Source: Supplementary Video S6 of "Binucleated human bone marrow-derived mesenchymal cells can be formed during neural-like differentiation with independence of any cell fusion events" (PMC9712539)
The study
The authors culture mesenchymal stromal cells from the bone marrow of healthy human donors (hBM-MSCs, passage 3-4), put them in a neural induction medium (retinoic acid, dibutyryl cAMP, BDNF, GDNF and IGF-1, after 2 days in serum-free basal medium), and follow cells and nuclei by live imaging.

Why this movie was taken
It is the overview movie of nuclei during neural induction. Cells were transfected with histone H2B-GFP, which labels chromatin, so nuclei of expressing cells are green; untransfected cells have no green nucleus. Green fluorescence is overlaid on a grey transmitted-light image (phase contrast, judging from related figures). Single panel with a black border. Widefield microscope, 37 °C, collagen IV coating, gridded dish (µ-Dish Grid-500). Images were taken every 30 min within the first 71 h after induction medium was added; the exact span of this clip is not stated and no clock is visible in the two frames checked. The matching figure has a 25 µm scale bar; none is visible in those frames.

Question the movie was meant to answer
What, if anything, happens to the shape and position of the nuclei while the cells are in neural induction medium?

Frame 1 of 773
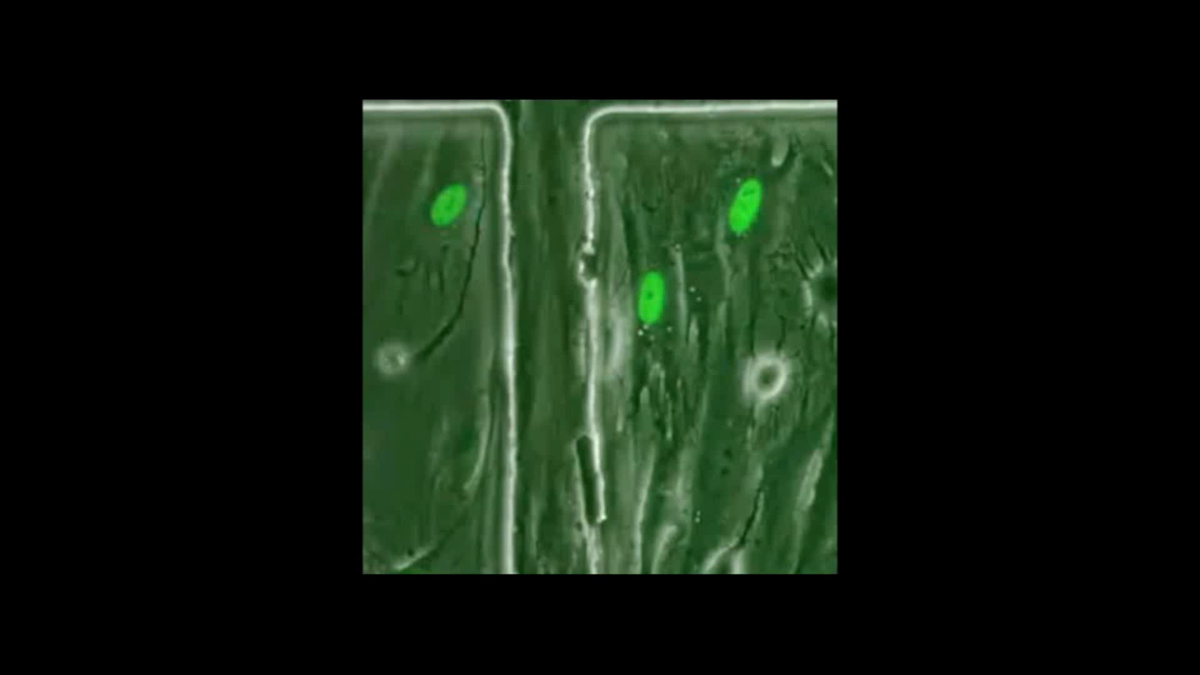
Bone-marrow stromal cells are adherent, fibroblast-like cells that grip the collagen IV coating through integrins and pull on it with actomyosin stress fibres. In spread cells generally, LINC-complex proteins tie this cytoskeleton to the nuclear envelope, and microtubule motors help position the nucleus. The nucleus lies flat and elongated along the cell's axis; actin bundles over it contribute, but the geometry of a thin cell around a lamina with surface to spare may be enough by itself (PMC10308086). The induction medium combines retinoic acid, dibutyryl cAMP, which mimics a rise in cAMP, and three growth factors. In some cells cAMP signalling inactivates RhoA through PKA and rounds the cell body (PMC3510439), so the medium could alter the forces on the nucleus as well as gene expression; the movie tests whether nuclear shape or position follows.

At the start, the cells are still mostly flat, broad and stromal, lying as a low-contrast, roughly aligned sheet across the grooves of the gridded dish. Three cells express H2B-GFP; their nuclei are single, smooth-edged ovals, lengthened roughly along the local cell direction, as expected in spread cells. Small dark spots within the chromatin are probably nucleoli, which contain little histone. No labelled nucleus shows condensed mitotic chromosomes, so these cells look to be in interphase. A few unlabelled, phase-bright round bodies are probably cells that have rounded up or are weakly attached, though one frame cannot say why.

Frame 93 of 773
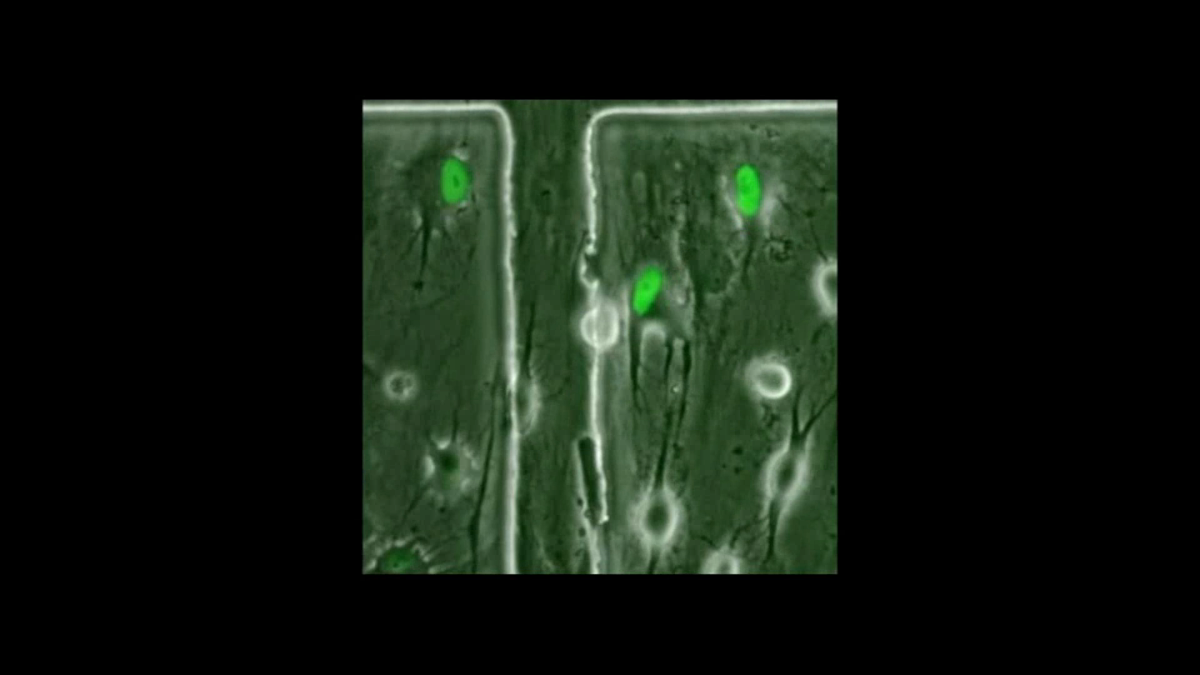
The cells are withdrawing their broad, flat cytoplasm toward the nucleus while staying anchored at a few points. Below the central labelled nucleus, gaps in the sheet open into rounded arches and leave narrow prongs between them. The cell below it contracts into a phase-bright body with a long, thin arm, and a nearly invisible flat cell near the lower left becomes compact and spiky. These arms therefore look like cytoplasm left behind between retracting edges rather than growth-cone outgrowth. Loss of stress-fibre and adhesion support, perhaps through cAMP, is a plausible cause.

The three bright nuclei stay smooth ovals but reorient: both upper nuclei swing through a tilt to near upright, while the central one tilts away from upright. They shift only slightly, probably turned as cytoskeletal forces around them rebalance. Weak H2B-GFP also appears in two lower-left cells, from rising expression, rounding that thickens the nucleus, or, at the edge, entry.

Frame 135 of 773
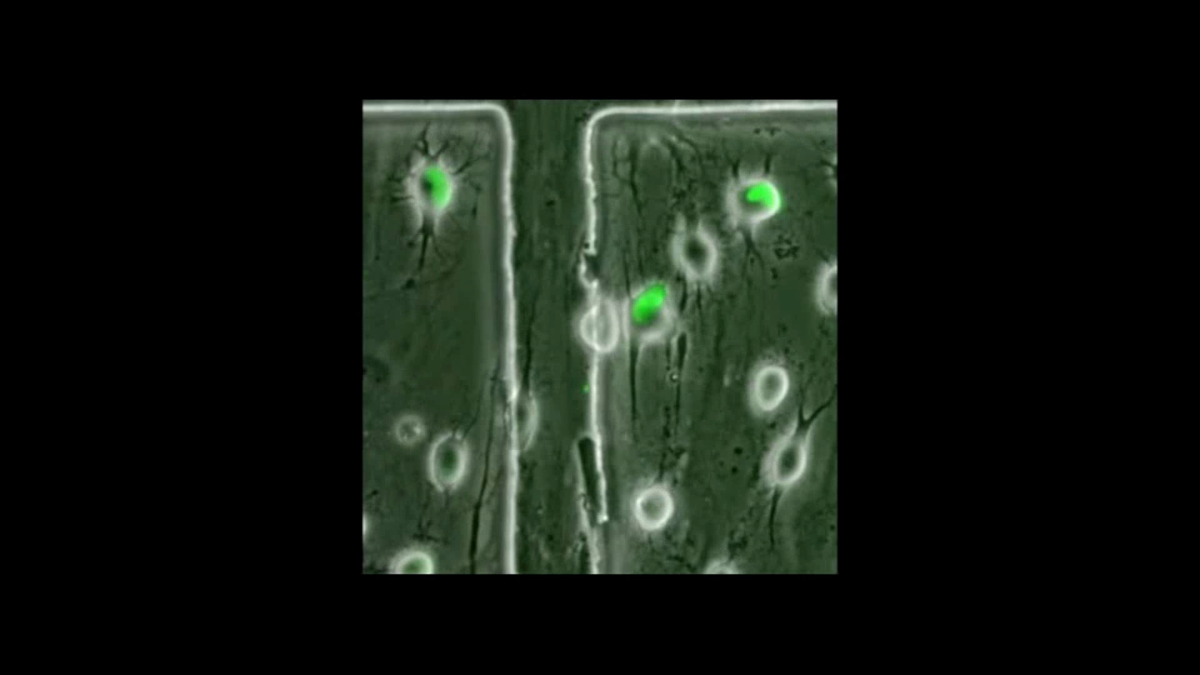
The labelled cells are now rounding up, and their nuclei contract in outline and in two cases lose their oval shape. The projected area of both upper nuclei falls by roughly 40 to 50% in about two and a half hours, so the flat discs are probably becoming thicker bodies as the cells stop pressing them against the dish. In the upper-right cell the nucleus stays oval until the cytoplasm gathers around it, then becomes bean-shaped within one 30-min step and settles against the cell edge. The upper-left nucleus narrows more gradually into a similar off-centre crescent. Both hollows face the cell interior, so gathered cytoplasm, probably a centrosome-centred mass of microtubules and intermediate filaments, may be pressing into the nucleus. A rounded nucleus would allow this, because elsewhere its lamina has been found folded and in excess, and so free to take many shapes (PMC10308086). The central nucleus, in the cell slowest to round, mainly tilts and shortens.

Thin radiating arms mark remaining attachments, supporting retraction over outgrowth. The unlabelled flat cell between the two right-hand nuclei holds its spread shape, then abruptly collapses, as if adhesions failed together; the lower cell loses its long arm. No chromosome plate or chromatin fragments appear, arguing against mitosis or late apoptosis, although H2B cannot exclude early cell stress.

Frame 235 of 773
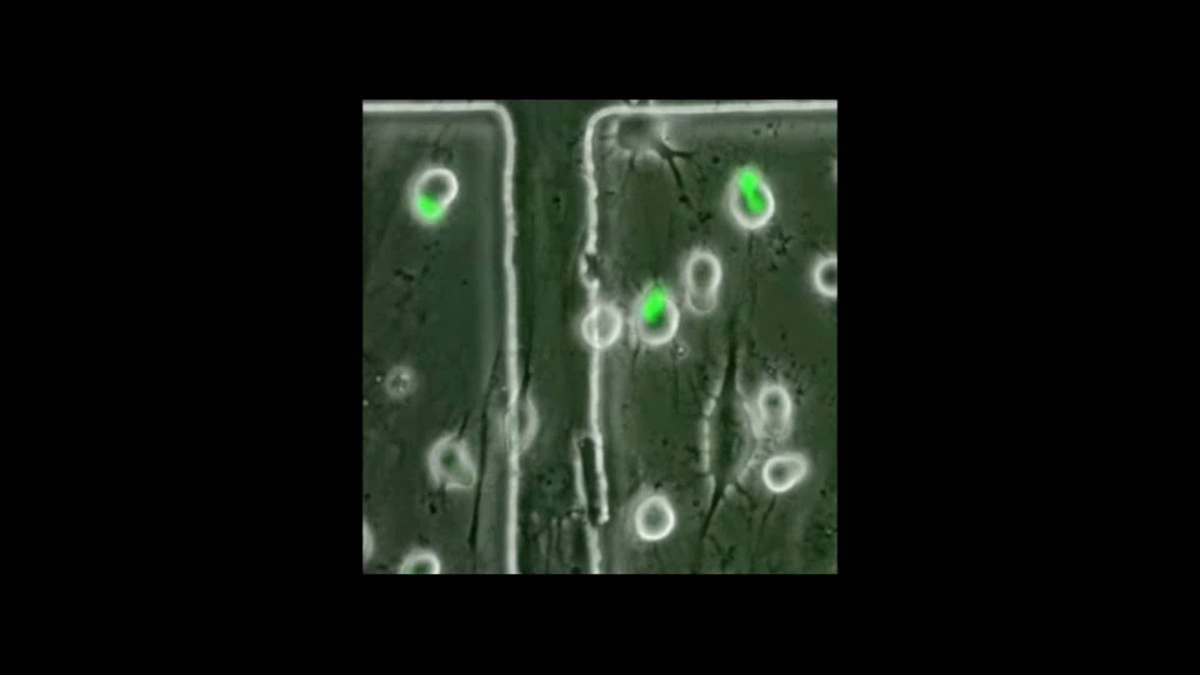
Having lost most of their spread cytoskeleton, the labelled cells no longer hold their nuclei in place, and the nuclei now move and push out the cell surface. In the upper-right cell, two upper arms stay anchored in the same places for most of the interval. Meanwhile the nucleus goes from the top to a bulge at the right edge, to a crescent along the lower right, back through the centre, and out of the top as a blunt finger. Arms that do not turn mean the nucleus is moving inside the cell, so pivoting of the whole body cannot explain this; microtubule motors or cortical actomyosin flow are candidates. The same nucleus rounds and flattens reversibly, then becomes bent and waisted, as a soft nucleus under shifting forces would. The waist is not division, since the chromatin stays in one piece.

In the upper-left cell, the arms go as the nucleus enters a bulge at the lower end. The nucleus then lengthens into a finger protruding from the left side for over an hour, draws back to a cap, and appears at the top and again at the lower left in jumps too fast for 30-min sampling to trace. With no arms left there, turning of the whole cell remains possible. The central nucleus stays oval and turns upright, protruding from the cell edge as its cell finally rounds.

Unlabelled cells also become lobed. Near the lower right, a flat cell contracts abruptly into a scalloped spindle, so cells respond asynchronously.

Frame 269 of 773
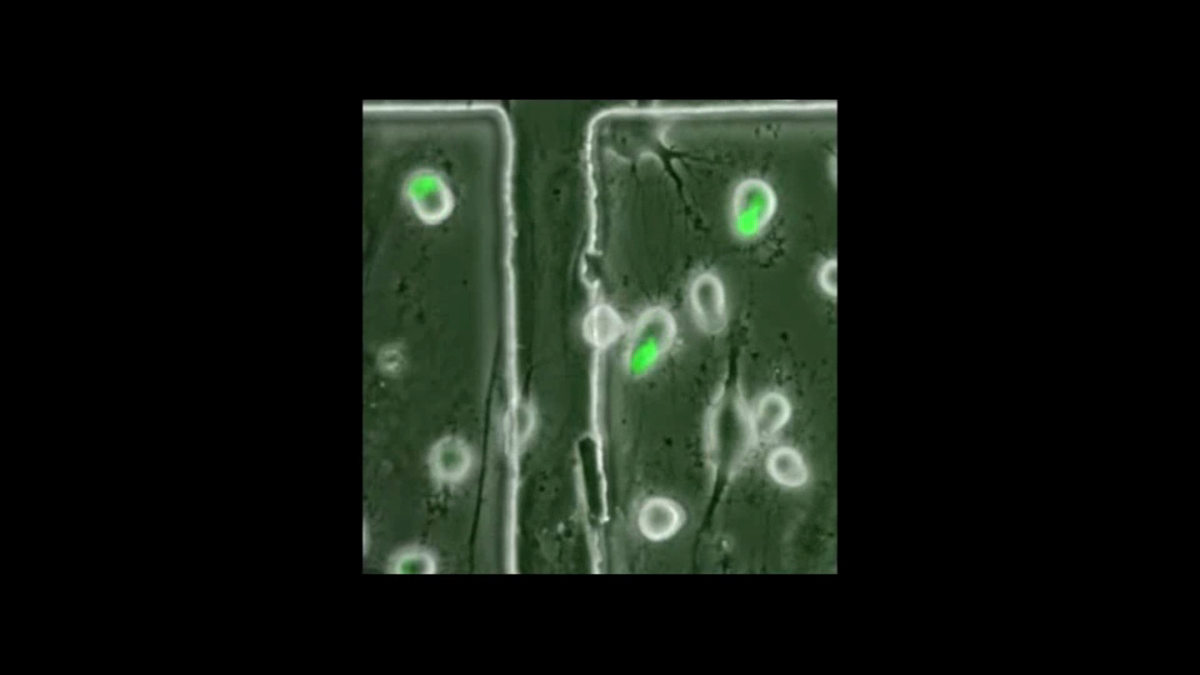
Once freed from their spread shape, the nuclei travel around the cells rather than settling. In the central cell the nucleus leaves its protruding upper position, rounds up inside the cell, flattens against the lower-left edge, then lengthens and bulges from the lower end as the cell itself elongates. Because the nucleus changes depth and shape on the way, whole-cell rotation alone explains this poorly; microtubule motors or cortical actomyosin probably push it, though out-of-plane turning remains possible.

The upper-right nucleus keeps its waist while swinging from top, through left, to bottom. Its wider lobe stays at the cell edge, and a thinner lobe reaches inward. The outline turns with it, so pivoting could contribute here. The lobes stay joined, again arguing against division. The upper-left nucleus lingers at the lower end, then abruptly appears at the top.

Unlabelled cells keep retracting: the scalloped spindle narrows and smooths, and webbing between the arms of the spiky cell near the grid corner draws back. The weakly labelled lower-left cell rounds up.

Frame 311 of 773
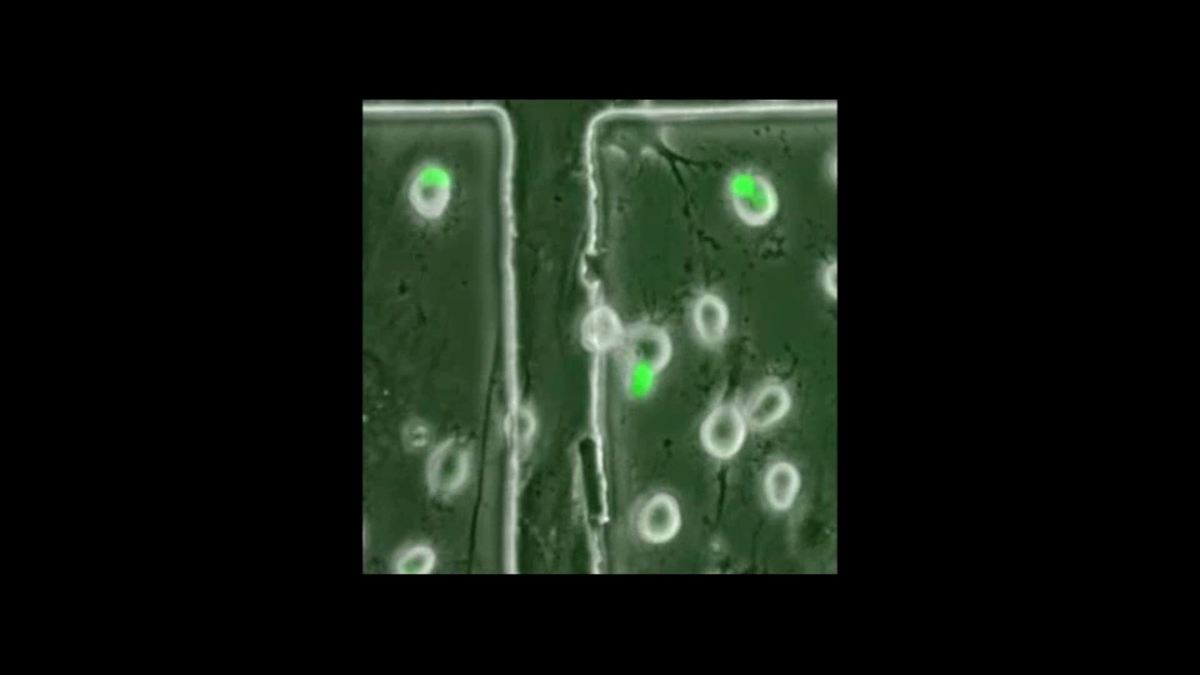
The rounded cells keep moving their nuclei, now in a more consistent direction. The upper-right nucleus swings anticlockwise from the bottom, around the right side, to the upper left; with the earlier passage down the left side, this makes roughly a full circuit. Its wide lobe stays at the edge and its thin lobe points inward, while the oval cell outline turns with it. The cell could be pivoting on few adhesions, but a nucleus pushing the outline ahead of it would look the same, and this nucleus moved earlier inside a body held still by its arms. The upper-left nucleus drops to the bottom, then also returns anticlockwise to the top as a cap.

The central nucleus does not circle. It stays oval, tilts, then protrudes from the lower end, with the cell drawn in behind it. Local cortical weakness or cytoplasmic pressure may hold it there.

The scalloped spindle stays extended, then abruptly rounds, keeping a thin lower tether. Its sudden recoil fits adhesion failure under residual tension. The spiky cell near the grid corner flattens: its body loses contrast until a small dark spot, probably a nucleolus, shows within it, while its branches persist.

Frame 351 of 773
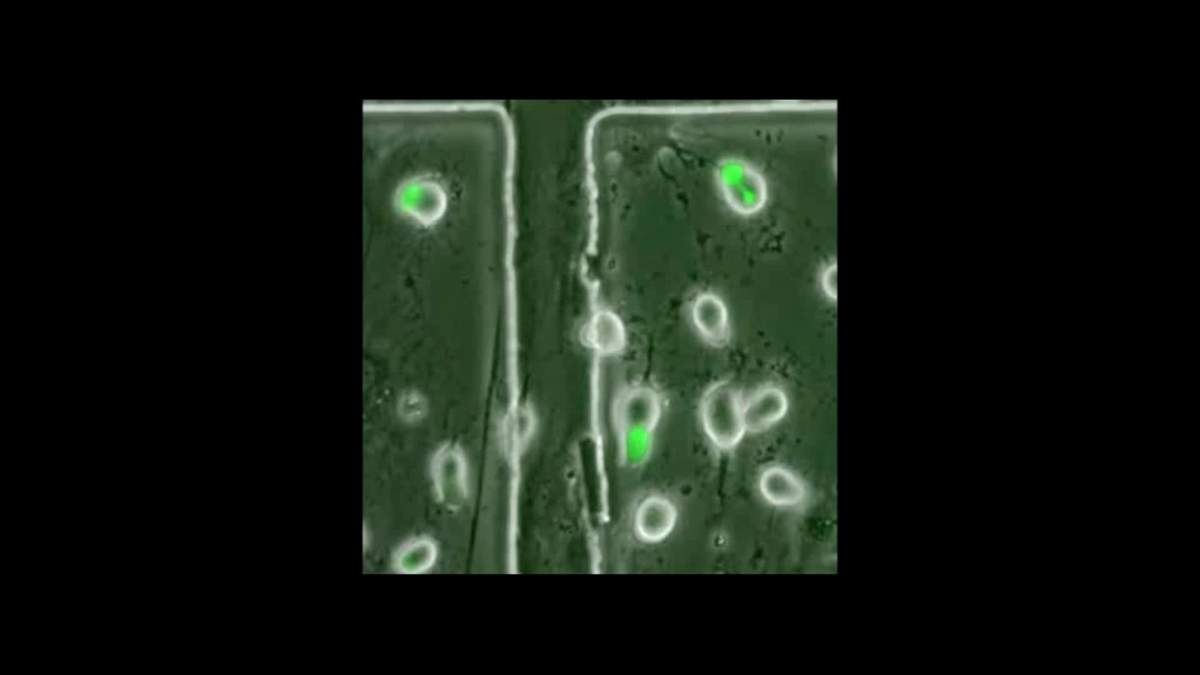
The central cell is now moving as a whole, with its nucleus at the front. It pulls clear of the rounded cell on the grid wall and travels toward the lower cells in steps: a quick shift, a slow drift, then another quick shift. A thin tether stretches behind it. This weakens my earlier idea of a locally weak cortex merely holding a bulge. Rear contraction as adhesions let go could drive the nucleus forward, perhaps along a thin, barely visible lamella, since faint cytoplasm flanks the nucleus by the end.

The upper-left nucleus holds at the top, then swings anticlockwise to the left edge as the cell outline turns too, which keeps pivoting possible. The upper-right nucleus stops circling and only wavers. Its inner lobe swells into a knob joined by a narrow neck. Without condensed chromosomes or separation, this still looks like deformation rather than division.

One of the paired unlabelled cells dims and lengthens, perhaps partly respreading.

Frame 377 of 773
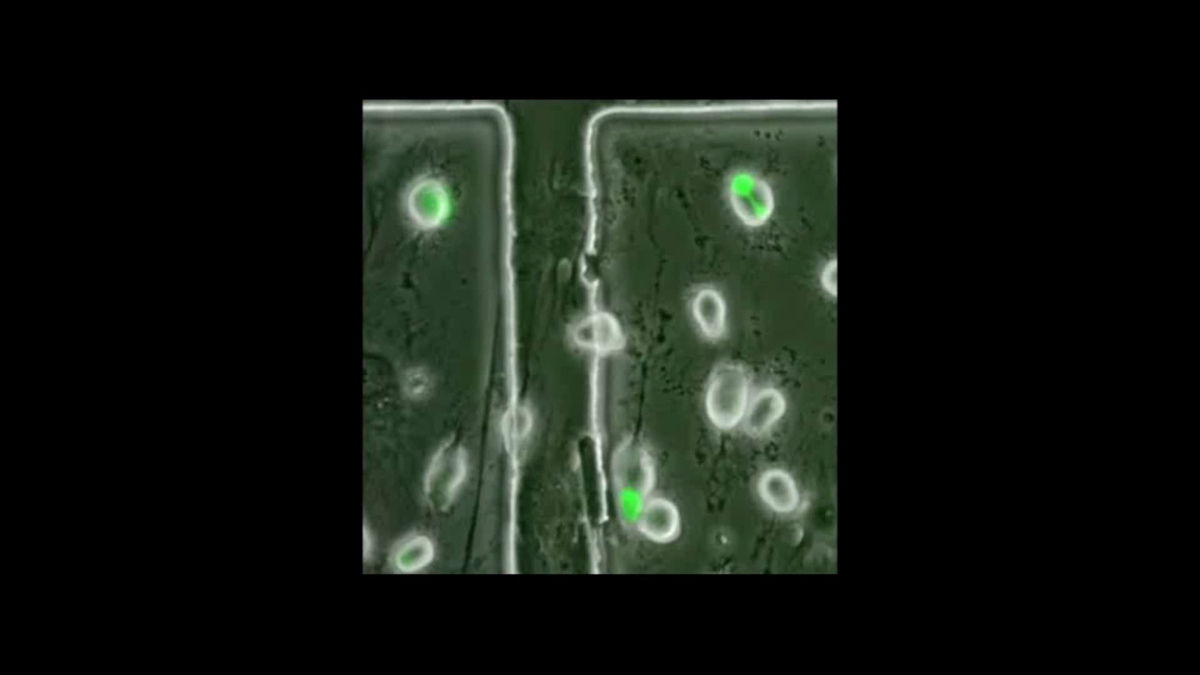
The upper-left cell is still turning its nucleus, which passes from the left edge through the bottom to the right. With the earlier swings, this exceeds a full anticlockwise circuit, each 30-min step being about a quarter turn or less. The chromatin then broadens and dims across the cell, probably as the nucleus tilts or moves in depth. Motor-driven movement and whole-cell turning both remain possible.

The central cell keeps advancing nucleus first, paying out its tether and gaining speed over successive exposures until it comes alongside the rounded lower cell. Its nucleus shortens there, perhaps squeezed by its own cortex or the neighbour, while the cell body loses phase brightness, suggesting slight flattening.

The upper-right nucleus becomes more dumbbell-like as its inner lobe lengthens toward the opposite edge. A thin chromatin bridge still joins the lobes, so this remains deformation; nothing has separated.

The unlabelled branched cell near the grid corner draws out into a thin sheet: its thick arms fade and the body can barely be told from the dish. This looks like respreading of a cell that had only partly retracted, so retraction is reversible even while neighbours stay round.

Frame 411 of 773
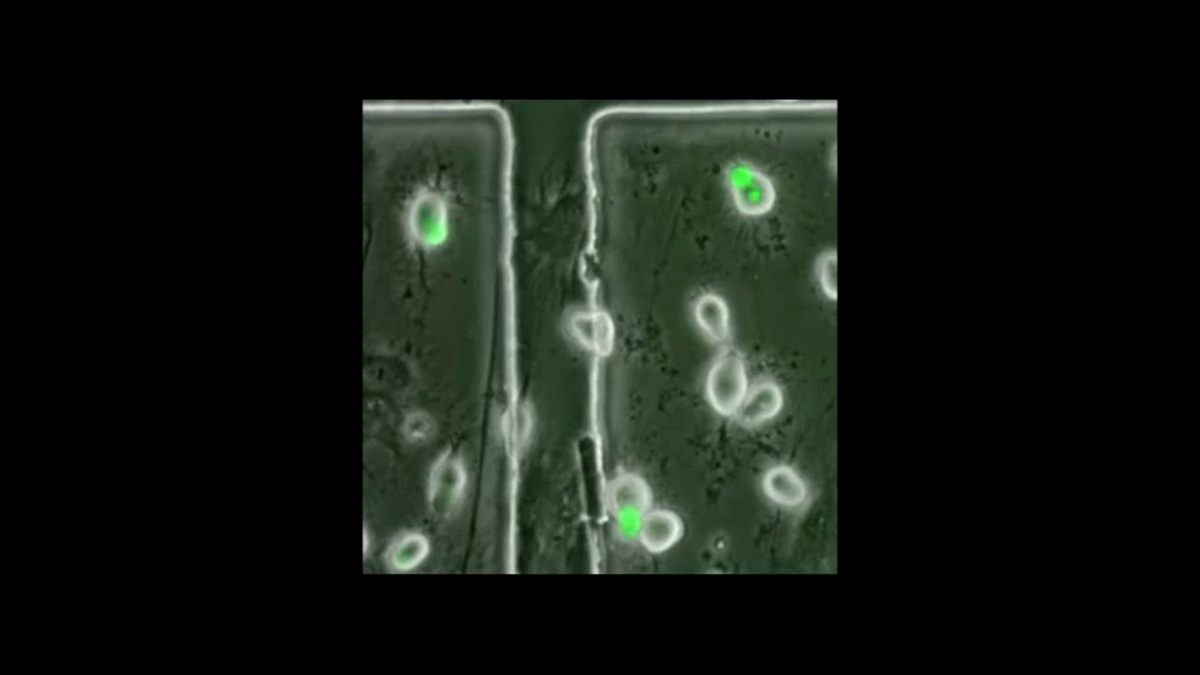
The upper-left cell puts out or re-exposes arms while its nucleus keeps moving. A lower arm becomes long and thick and finer arms appear above; meanwhile the chromatin goes from the right side to the left as a broad, dim patch, tightens and brightens there, moves to the top, then drops to the lower right. The earlier anticlockwise direction is therefore not kept. Because the lower arm stays below the cell throughout, in-plane rotation of the whole cell explains these reversals poorly; shifting motor or cortical forces on the nucleus fit better.

The upper-right nucleus loses its visible inner lobe, becomes a single rounded mass, then bends and regains a small inner knob. That reversal supports deformation over division or fragmentation, although the final link is hard to see and depth changes may hide part of the chromatin.

The central cell draws its rear body toward its leading nucleus and becomes compact and phase-bright, so its apparent flattening was temporary. Its tether fades into fragments, probably as rear adhesions release. An unlabelled oval cell tapers toward the paired cells, apparently making contact.

